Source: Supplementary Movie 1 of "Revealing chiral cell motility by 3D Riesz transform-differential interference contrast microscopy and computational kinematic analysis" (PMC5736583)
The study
The authors develop RT-DIC, a Fourier filtering step that turns a shadow-cast DIC image of unstained cells into an intensity image in which objects appear bright without shadows. They use it, with computational motion analysis, to study neuronal growth cones and Dictyostelium cells.

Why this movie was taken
To image one living growth cone by RT-DIC and then by fluorescence. The growth cone, at the tip of a neurite, is labelled with GFP and lies on a 2D substrate; the paper's neurons are mouse embryonic hippocampal neurons, though the movie's caption does not name the cell source. Single view, two successive parts: first 300 s of DIC (gray) overlaid with RT-DIC (magenta), then, after a 20 s interval, 300 s of GFP fluorescence (green) under low-power illumination. Labels in the frames name the mode. Playback is 30 times actual speed at 30 frames per s. Scale bar 2 µm. No clock is printed.

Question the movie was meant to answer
How do the shape and movement of the growth cone and its filopodia, and the image signal, behave over time under each imaging method?

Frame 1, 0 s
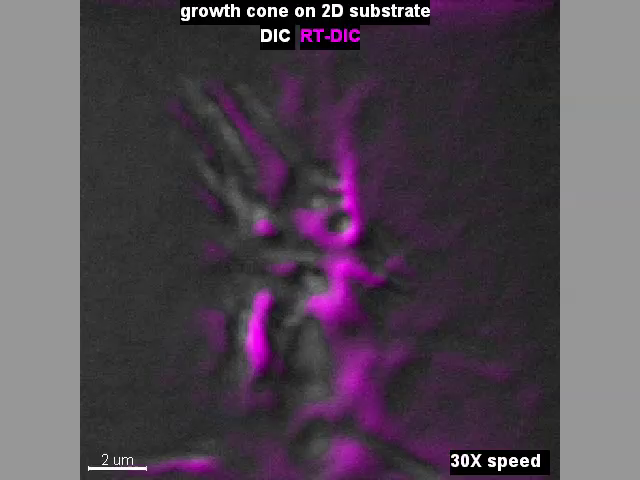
The growth cone is the motile, sensing tip of a neurite, here probably from a mouse hippocampal neuron. In growth cones generally, microtubules carry membrane and organelles into a thick central domain. Around it, a thin actin-rich periphery forms lamellipodial sheets and filopodia, which are bundles of parallel actin filaments. Filopodia lengthen when polymerization at their tips outpaces the myosin II-assisted rearward flow of actin, and shorten when flow wins. Where adhesions grip the substrate, flow is resisted, and the growth cone can pull itself forward and steer.

This growth cone appears spread and exploratory: several slender, roughly parallel filopodia, up to about 5 µm long, fan from its distal end, and shorter projections leave its flanks. The RT-DIC signal follows optical path differences rather than any one protein, so its strong, lumpy signal along the core probably marks thicker, organelle-rich cytoplasm, while the thin processes are fainter. A round body about 1 µm across near the base of the distal filopodia could be a vacuole or large endosome. One frame cannot say which filopodia are growing or retracting. The coming 300 s will test that without fluorescence excitation, before GFP imaging follows the same growth cone.

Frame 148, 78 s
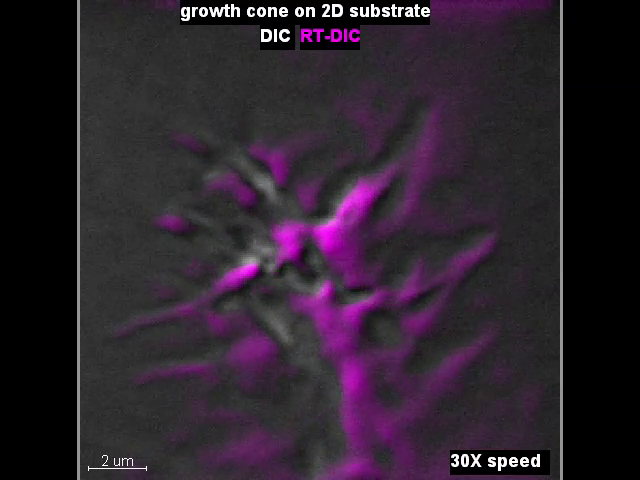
The growth cone is remodelling its periphery quickly without clearly advancing: filopodia appear and vanish within tens of seconds while the thicker core stays in roughly the same place. The parallel distal fan shortens and breaks up by about 26 s, as a roughly 4 µm process appears on the opposite side, swings upright from about 32 s and is gone by 40 s. Long, curved processes then reach out distally and sideways between about 39 and 65 s, and are lost by 78 s, leaving filopodia radiating from both flanks.

A 4 µm change within 13 s is faster than actin polymerization usually extends a filopodium, so some processes probably swing or bend into and out of focus, as that one visibly swings, rather than only growing and shrinking at their tips. In other work, growth cone filopodia bend where their actin bundle is flexible (PMC9068697), and in several cell types filopodia rotate with myosin V and X involved (PMC8960877). Weak adhesion would allow such movement, and could explain why this activity yields no net advance.

The round body in the first note is no longer recognizable by 13 s, so it may have been a transient gap between folds rather than a vacuole.

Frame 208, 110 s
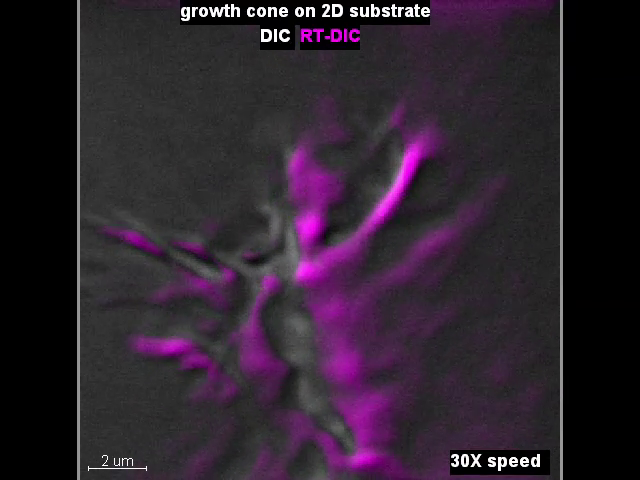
The growth cone is consolidating many short projections into fewer, larger processes, still without clear overall advance. On its distal side, a short, thick process and a separate, fainter filopodium line up by about 99 s as one curved process roughly 6 µm long, whose signal strengthens by 110 s. Its tip stays near where the faint filopodium already ended, so this is probably not fresh tip growth. Lateral movement and zippering of actin bundles, or settling into focus, fits better. A broad lobe forming beside it from 99 s may be a membrane veil or ruffle.

On the opposite flank, one long filopodium shortens and is lost by about 105 s, while nearby processes reach outward some 2 µm between 94 and 110 s. At roughly 0.15 µm/s, actin polymerization could manage that, perhaps helped by straightening. Growth and retraction therefore seem to be controlled locally, filopodium by filopodium. The core now appears as two bands around a weaker-signal corridor, possibly a flatter region.

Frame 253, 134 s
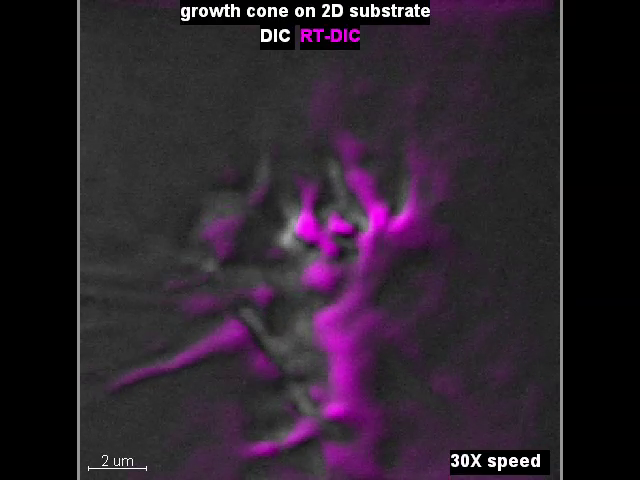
The growth cone is drawing in its distal side while its opposite flank reorganizes. The long curved distal process shortens and curls toward the core, its tip shifting about 2 µm between 110 and 126 s. A thinner neighbour swings upright and meets its base by about 130 s, leaving a compact cluster of stubs. In growth cones generally, retrograde actin flow is usually slower than this roughly 0.15 µm/s, so buckling of the actin bundle or release of adhesion probably adds to any tip disassembly. The broad lobe resolves into short projections, consistent with a transient ruffle.

Across the flank, a filopodium reaching beyond the view straightens by 118 s, then fades from 126 s, through retraction or loss of focus. Below it, a sharply bent process becomes a straighter, broad-based one about 5 µm long, while its tip hardly moves after 118 s. Tip adhesion with tension from the core would explain this. Nearer the neurite, another projection lengthens from 122 s, so protrusion continues locally as the distal side collapses.

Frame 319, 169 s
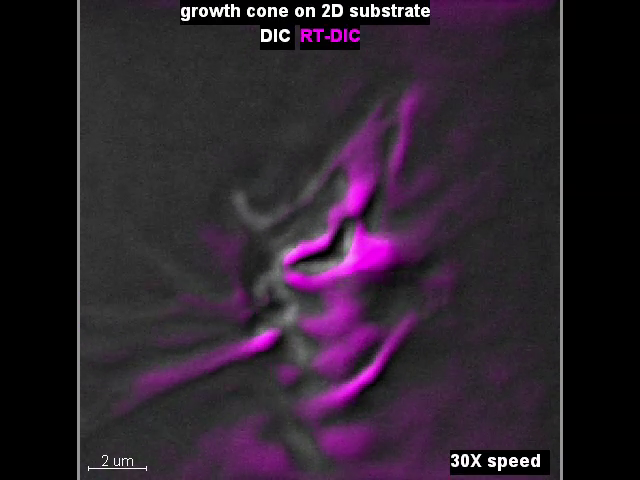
The distal collapse was temporary: the growth cone re-extends a fan of filopodia, then gathers part of it into a thicker bundle. Between 134 and 151 s the stubs give way to several roughly parallel processes 4–5 µm long. The outermost gains about 2.5 µm, near 0.15 µm/s, which rapid tip polymerization could support, with unbending or entry into focus contributing. From 157 s the neighbours lean together and by 169 s share a broad, web-like base, strengthening the case for zippering of actin bundles. Below them, the bundle and the thick core margin enclose a weaker-signal space, perhaps a thin veil or open gap.

On the opposite flank, a filopodium reaching beyond the view reappears abruptly at about 136 s where one had faded, so loss of focus probably explains that fading better than retraction. It sweeps onto the process below, and by 145 s the two form one thick strand. By 150 s they have parted, leaving the lower one kinked before it straightens again, unless another replaces it. Bundles can therefore come together and separate within seconds, which weakens the earlier idea of a firmly anchored tip. The base ends about 1 µm closer to the core, suggesting that flank is drawing in. On the other side, a curved process nearly 5 µm long appears near the neurite from about 151 s, so protrusion has shifted without clear net advance.

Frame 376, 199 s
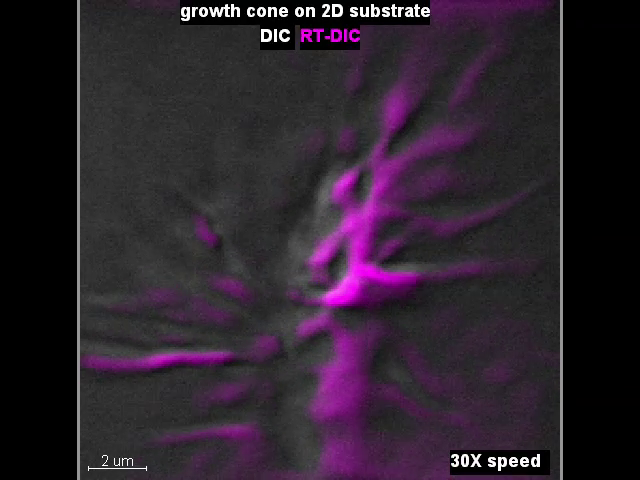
The growth cone reshapes its distal side again, from one thick bundle into a finer, branched fan. The bundle and a neighbouring process draw together as the space between bundle and core margin narrows, and by 199 s that space is nearly closed and the bundle is broken up. Several filopodia now spread sideways from a shared trunk. The spike at the core margin gains over 2 µm between about 179 and 184 s, too fast for tip polymerization alone, so swinging or entry into focus probably contributes.

The margin itself moves roughly 0.7–1 µm toward the neurite, about 0.03 µm/s, which would fit retrograde actin flow or contraction. A hooked filopodium beside the bundle draws in at about 0.1 µm/s and is lost by 189 s.

On the opposite flank, the long filopodium pivots rather than simply growing, and two adjacent processes appear to merge by 194 s, perhaps by zippering. Toward the neurite, separate lobes become one column, suggesting that cytoplasm or membrane is consolidating into a shaft; the curved process there is gone by 179 s.

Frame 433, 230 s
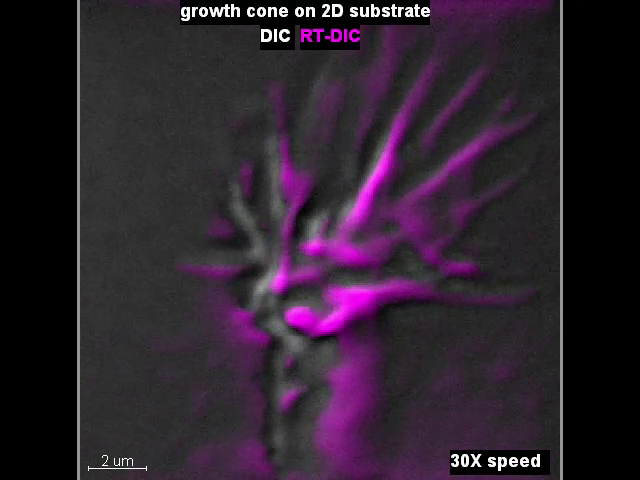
The growth cone pulls in the flank opposite the distal fan while filopodia spread distally from a more compact core. The long flank filopodium still reaches beyond the view at 209 s, then becomes shorter and thicker, and by 224 s only a bright fold remains beside the core. Its outer end moves inward at roughly 0.5 µm/s, too fast for tip disassembly or ordinary retrograde flow. Its adhesion probably failed, letting tension recoil or buckle it and crowd its membrane and cytoplasm into the fold, although lifting out of focus could contribute.

Protrusion continues elsewhere. From about 209 s, slender processes stand up distally beside this flank, and by 230 s the branched trunk has resolved into straighter, separate filopodia, perhaps through unzippering or tensioning of actin bundles. The core's rear margin shifts about 1 µm toward the neurite, so there is still no advance.

The column I earlier called a consolidating shaft may be only one side of the neurite, since an opposite margin emerges by 230 s.

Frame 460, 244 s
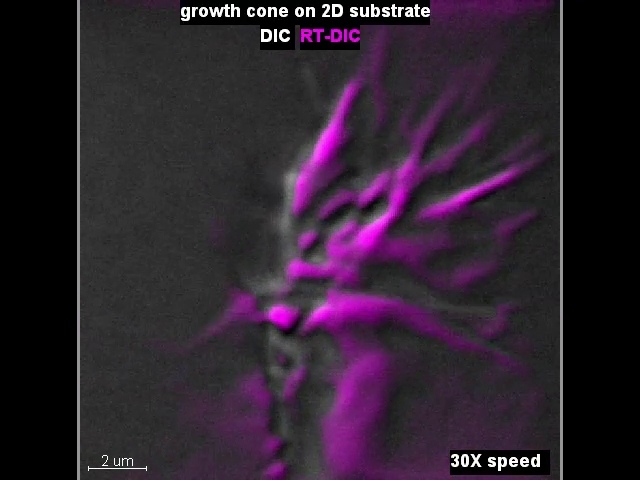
The growth cone is gathering its distal filopodia into fewer bundles while processes on both sides sweep back toward the neurite. Little changes until 232 s, then the slender processes that had stood up beside the opposite flank disappear as separate spikes. A tapered process nearly 5 µm long takes shape in their place and strengthens sharply by 244 s. Its signal builds up along most of its length, so lateral zippering of actin bundles, or movement into focus, fits better than tip growth.

The main filopodium of the fan bends near its middle from about 237 s, and neighbours now join it as branches from one trunk. Retrograde flow pushing or pulling on unequally anchored bundles could do this. Short folds between the bases are probably ruffling membrane.

The core-margin process pivots, its tip moving 2–3 µm toward the neurite, and a rear-pointing projection replaces the sideways spike on the opposite flank. Such swings imply weak tip adhesion. The core itself still does not advance.

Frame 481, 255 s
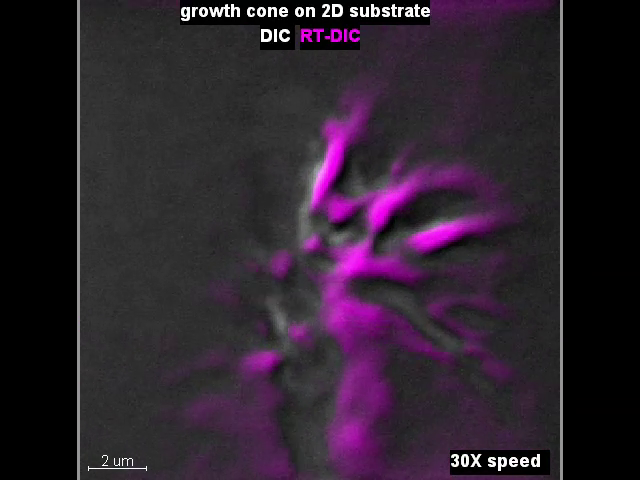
The growth cone is now drawing its distal fan in toward the core, and the filopodia bend and thicken as they shorten. The tapered process, which I suggested was still being bundled, loses roughly 1.5–2 µm of reach, most noticeably from about 248 s, and is kinked near its tip by 255 s. Branches on the main trunk lose their straight outer ends by 250 s and then arch sideways. The separate filopodium beside them shifts about 1 µm toward the neurite, becoming shorter and broader. Kinking and arching suggest actin bundles buckling under rearward pull, probably from myosin-assisted flow with weak tip adhesion. Tilting out of focus could exaggerate the shortening.

The weaker-signal corridor between the core's two bands is bridged from about 248–250 s, so membrane or cytoplasm may be compacting there. On the opposite flank, the bright fold and rear-pointing projection fade, while another fold appears about 1.5 µm nearer the neurite by 253 s, as replacement or displacement.

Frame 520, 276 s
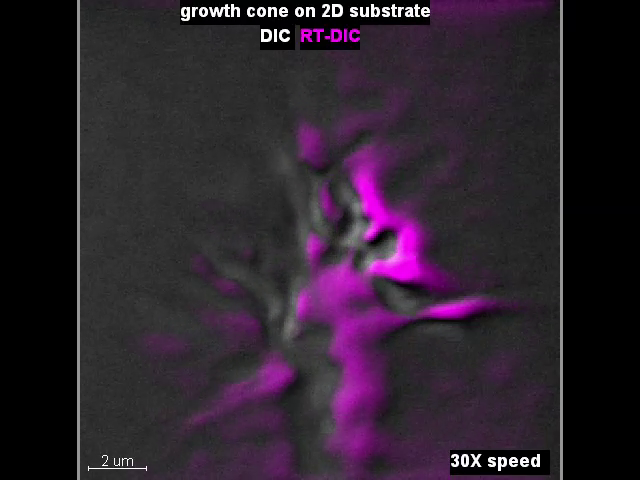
The growth cone's distal fan collapses into a folded ridge near the core. Two filopodia keep much of their reach until about 266 s, when the outer end of the main one thickens into a lobe. The neighbour then loses roughly 2 µm of strongly signalling length by 272 s, and the two join as an arc around a small hollow. At over 0.3 µm/s this is too fast for ordinary retrograde flow, so the actin bundles have probably buckled or recoiled after losing adhesion, piling up slack membrane. A ruffle linking their tips is also possible; no closing vesicle is visible. The tapered process fades from about 269 s, through retraction or loss of focus.

The core-margin filopodium does the opposite: it straightens and swings about 1.5–2 µm distally, reversing its earlier sweep and suggesting a flexible pivot at its base. Across the core, the rear-pointing fold draws out into a tapered projection, while the bridged corridor widens into a compact hub. Retraction remains local, without clear advance.

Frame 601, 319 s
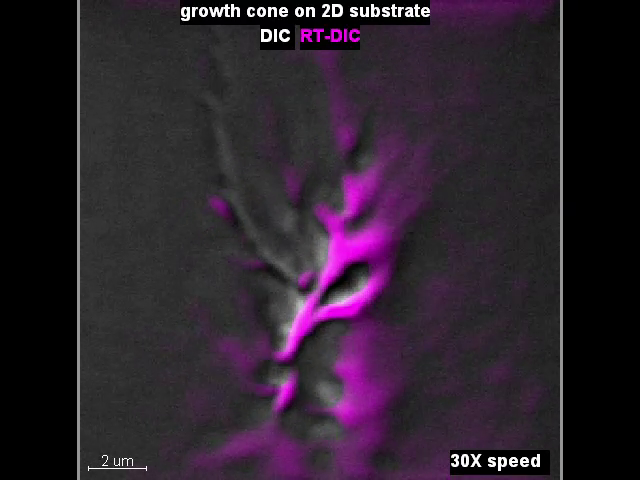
The growth cone draws its core inward, then re-extends distally. The remaining arc breaks up by 290 s, and the hub I took for compaction of the core proves transient: its bulk gives way to a narrow transverse ridge by 298 s, and the corridor reopens. That leading margin retreats roughly 1 µm toward the neurite. At about 0.05 µm/s, this fits retrograde actin flow. The ridge could be a contractile actin arc, which myosin II forms in other growth cones, or simply folded membrane. The core-margin filopodium joins its end, then curls distally and shortens.

On the opposite flank, a process beside the neurite swings steadily toward the core from about 292 s, its shaft moving some 3 µm at roughly 0.1 µm/s. Meanwhile, fine distal filopodia reappear from 290 s, so protrusion continues as the core recoils. Between 311 and 319 s, the ridge and flank process give way to an oblique, branching trunk around a small hollow, and a filopodium about 7 µm long appears on the opposite flank. Tip polymerization cannot explain either, so released bundles probably swung, straightened or came into focus. This is renewed reach, not yet advance of the core.

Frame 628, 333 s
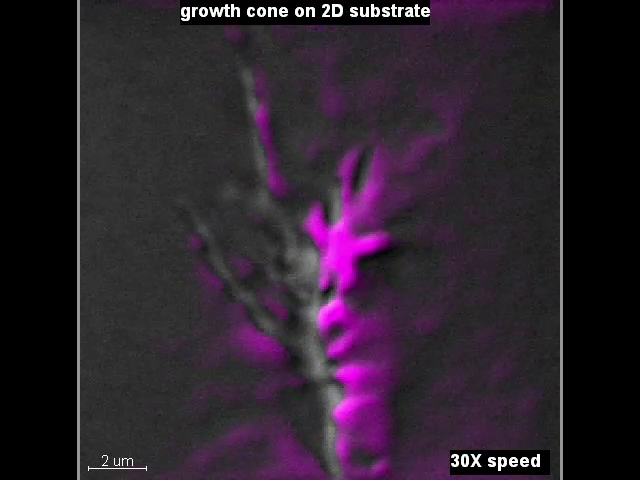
The growth cone draws a flank strand in against its core, while the distal trunk contracts into a node that keeps sending out filopodia. The trunk's hollow shrinks to a slit by 326 s and is almost closed by 333 s, so it was probably a gap between two actin bundles or membrane folds that zippered together. Short processes now radiate from this node, including a sideways spike about 1.5 µm long that appears from 330 s.

The flank strand covers its last 1.2–1.5 µm inward at about 0.1 µm/s, the pace it had kept since about 292 s, and closes the corridor. The core holds its position and, close to the neurite, stays a little over 2 µm wide in DIC until the strand reaches it, so the strand is gathered in rather than the core narrowing. Loss of flank adhesion, with rearward flow or tension in a thin edge, would explain this, although no force is measured. The stacked lobes where they meet may be folded surplus membrane.

The long flank filopodium swings more upright, and a second, about 5 µm long, becomes visible below it from 324 s, too fast for polymerization alone. Exploration continues without clear core advance.

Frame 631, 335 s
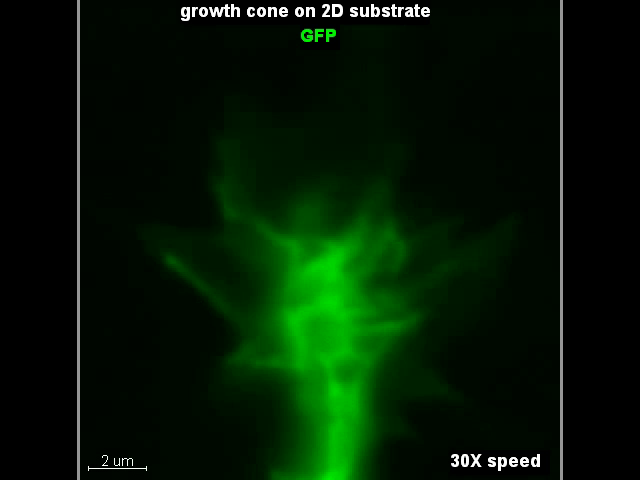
The growth cone is now seen through its GFP, and it proves to be a broad, filled structure continuous with the neurite. The switch of method and the 20 s imaging gap mean that the differences from the last RT-DIC view cannot be read as rapid movement. GFP is strongest in the neurite, about 1.8 µm wide, and in a core up to about 2.7 µm wide, probably because more labelled cytoplasm or membrane is stacked there. Filopodia leave both flanks and the distal end, and fainter, wedge-shaped signal between some of them suggests thin lamellipodial veils.

These widths resemble the core's DIC relief, and a flank filopodium and the distal edge lie roughly 1 µm from likely counterparts in the last RT-DIC view, so the growth cone probably changed only modestly during the gap. The RT-DIC column therefore marked only part of the core's width.

Within the core, a weaker-GFP area about 1 µm across has a stronger rim, with a smaller one toward the neurite. These could be vacuoles or other organelles excluding GFP, or thin areas between folds. Whether they persist over the coming frames will help to distinguish these.

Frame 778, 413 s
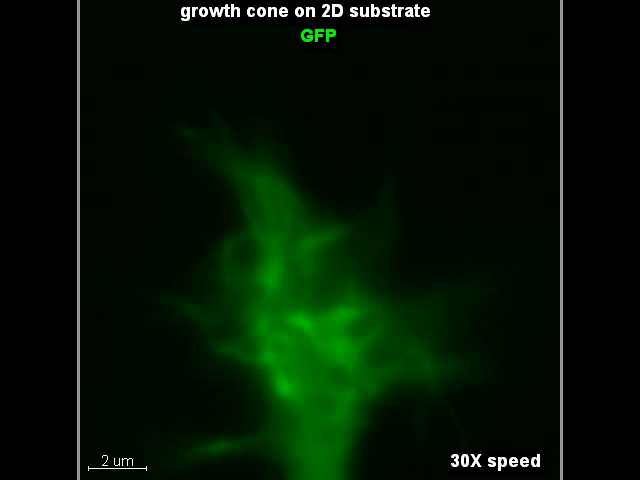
The growth cone pushes a distal veil slightly further out, then draws part of it back toward its core while the rest condenses into a narrow lobe. By 348 s one corner of the faint sheet, which spans two distal filopodia, reaches about 1 µm further, slow enough for tip polymerization. From about 345 s the other filopodium withdraws some 2.5 µm within 16 s, too fast for ordinary retrograde flow, so lost adhesion or recoil probably starts the collapse. By 361 s that side has folded, and the folded corner keeps moving toward the neurite, about 2.5 µm by 413 s. A transverse fold in the core follows at about 0.02 µm/s. Both later speeds suit retrograde actin flow, which probably carries these folds.

The surviving filopodia gather into a trunk splayed at its tip, probably by zippering. The trunk's GFP strengthens while the neurite's and core's dim, consistent with photobleaching there. Labelled cytoplasm or membrane has therefore probably thickened the lobe, though its tip has not passed the former veil edge.

The larger weaker-GFP area is no longer recognizable by 347 s, favouring a gap between folds over a vacuole. Flank processes also shift rearward, and a new one about 3 µm long stands beside the neurite by 413 s.

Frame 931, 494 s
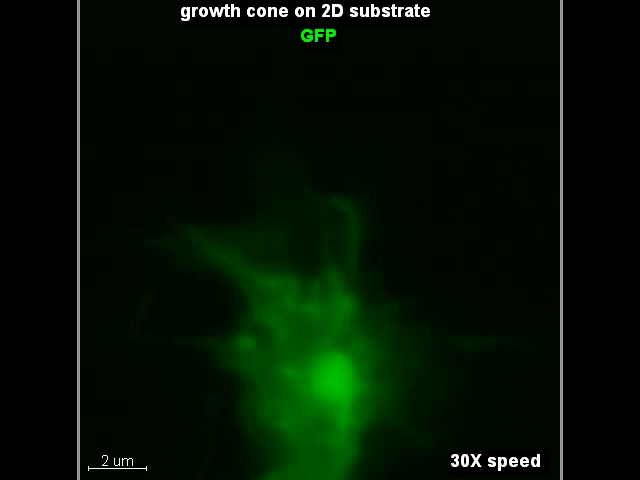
The growth cone is now retracting as a whole, for the first time clearly beyond local remodelling. The distal lobe's front withdraws steadily by about 3.5 µm, about 0.04 µm/s, while the core's transverse fold moves about 2 µm toward the neurite, so the two are squeezed together. Flank processes shift rearward too, and the one beside the neurite leaves the view by about 490 s. Retrograde actin flow probably contributes, but movement of the entire structure suggests that myosin II tension in the neurite is also overcoming weakened adhesion. Light-induced stress is possible, although reversible retractions occurred before fluorescence.

From about 450 s the fold compacts into a mound about 1.3 µm across, whose GFP rises by about 30% while the lobe dims. Bleaching cannot explain this; labelled cytoplasm or membrane has probably piled up there, perhaps helped by refocusing.

Protrusion persists on several sides. On one flank, a filopodium is visible to the edge of the view, some 5–6 µm from the core, from about 447 to 490 s, while a shorter one nearer the neurite lengthens from about 437 s and fades by 482 s. A faint one stands on the opposite flank from about 456 s. Another stands up distally from 467 s, its tip hooked by 494 s, suggesting buckling or weak anchorage.

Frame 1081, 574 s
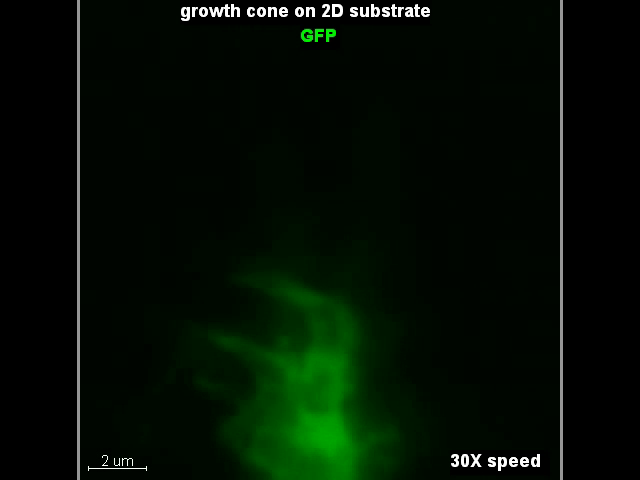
The growth cone keeps retracting as a unit. The distal margin of its core moves about 2.5 µm toward the neurite, near 0.03 µm/s, and the mound follows by about 2 µm, so the two close together slightly. The long flank filopodium is carried back almost parallel to itself until about 550 s, then swings flatter as its tip falls back faster than its base. Towing by the retreating core, with little grip at the tip, explains this better than tip disassembly. Neurite tension with weak adhesion still fits best.

On the other flank, the retreating filopodium gives way to a GFP-strong spot about 5 µm from the mound between 504 and 523 s. It stays nearly still, even shifting about 0.4 µm distally, while the mound moves 0.5 µm the other way. It could be a swollen or adhering tip, or a filopodium seen end-on, and its stillness argues against drift of the whole field.

The hooked filopodium first reaches about 1 µm further by 507 s, by straightening or tip growth, then folds sideways. By 560–574 s it is a thicker, stronger-GFP arch on two strands around a narrow gap. Neighbouring bundles have probably gathered there, with buckling as their bases retreat.

The faint distal veil is largely lost, and the distal core narrows to a neck. The mound broadens and dims, so its compaction has stopped or labelled material is spreading, though bleaching and defocus could contribute.

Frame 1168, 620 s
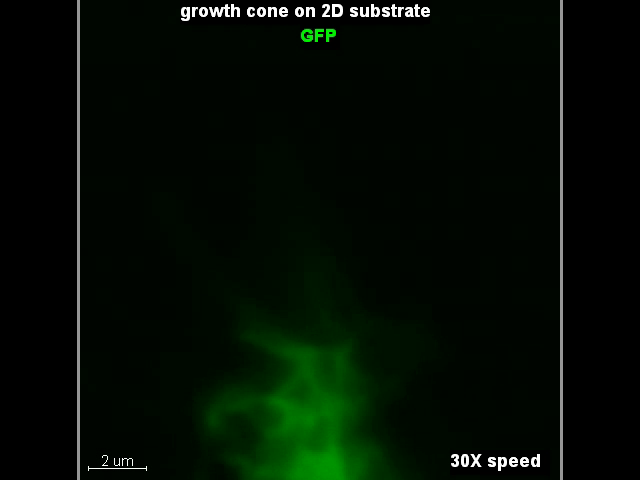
The growth cone keeps retracting, while its flank buckles and faint protrusion resumes distally. The distal margin moves 1.5–1.8 µm toward the neurite, near 0.03–0.04 µm/s. The mound follows by about 0.6 µm until 605 s and then meets the edge of the view, so it is unclear whether the two are still closing together. Sustained neurite tension with weak adhesion still fits.

The long flank filopodium buckles. From about 581 s a faint arc links its outer end to the process below, and it becomes a hook open toward the neurite. Its tip may be lagging or slack while its base retreats, or the two processes may have joined.

Between this filopodium and the distal arch, an oblique strand encloses a weaker-GFP triangle by 597 s that narrows by 620 s, probably a thin area or gap between folds that are drawing together. From 597 s, faint, blurred processes become visible up to 4–5 µm beyond the margin, through growth or refocusing. Exploration therefore probably continues during retraction.

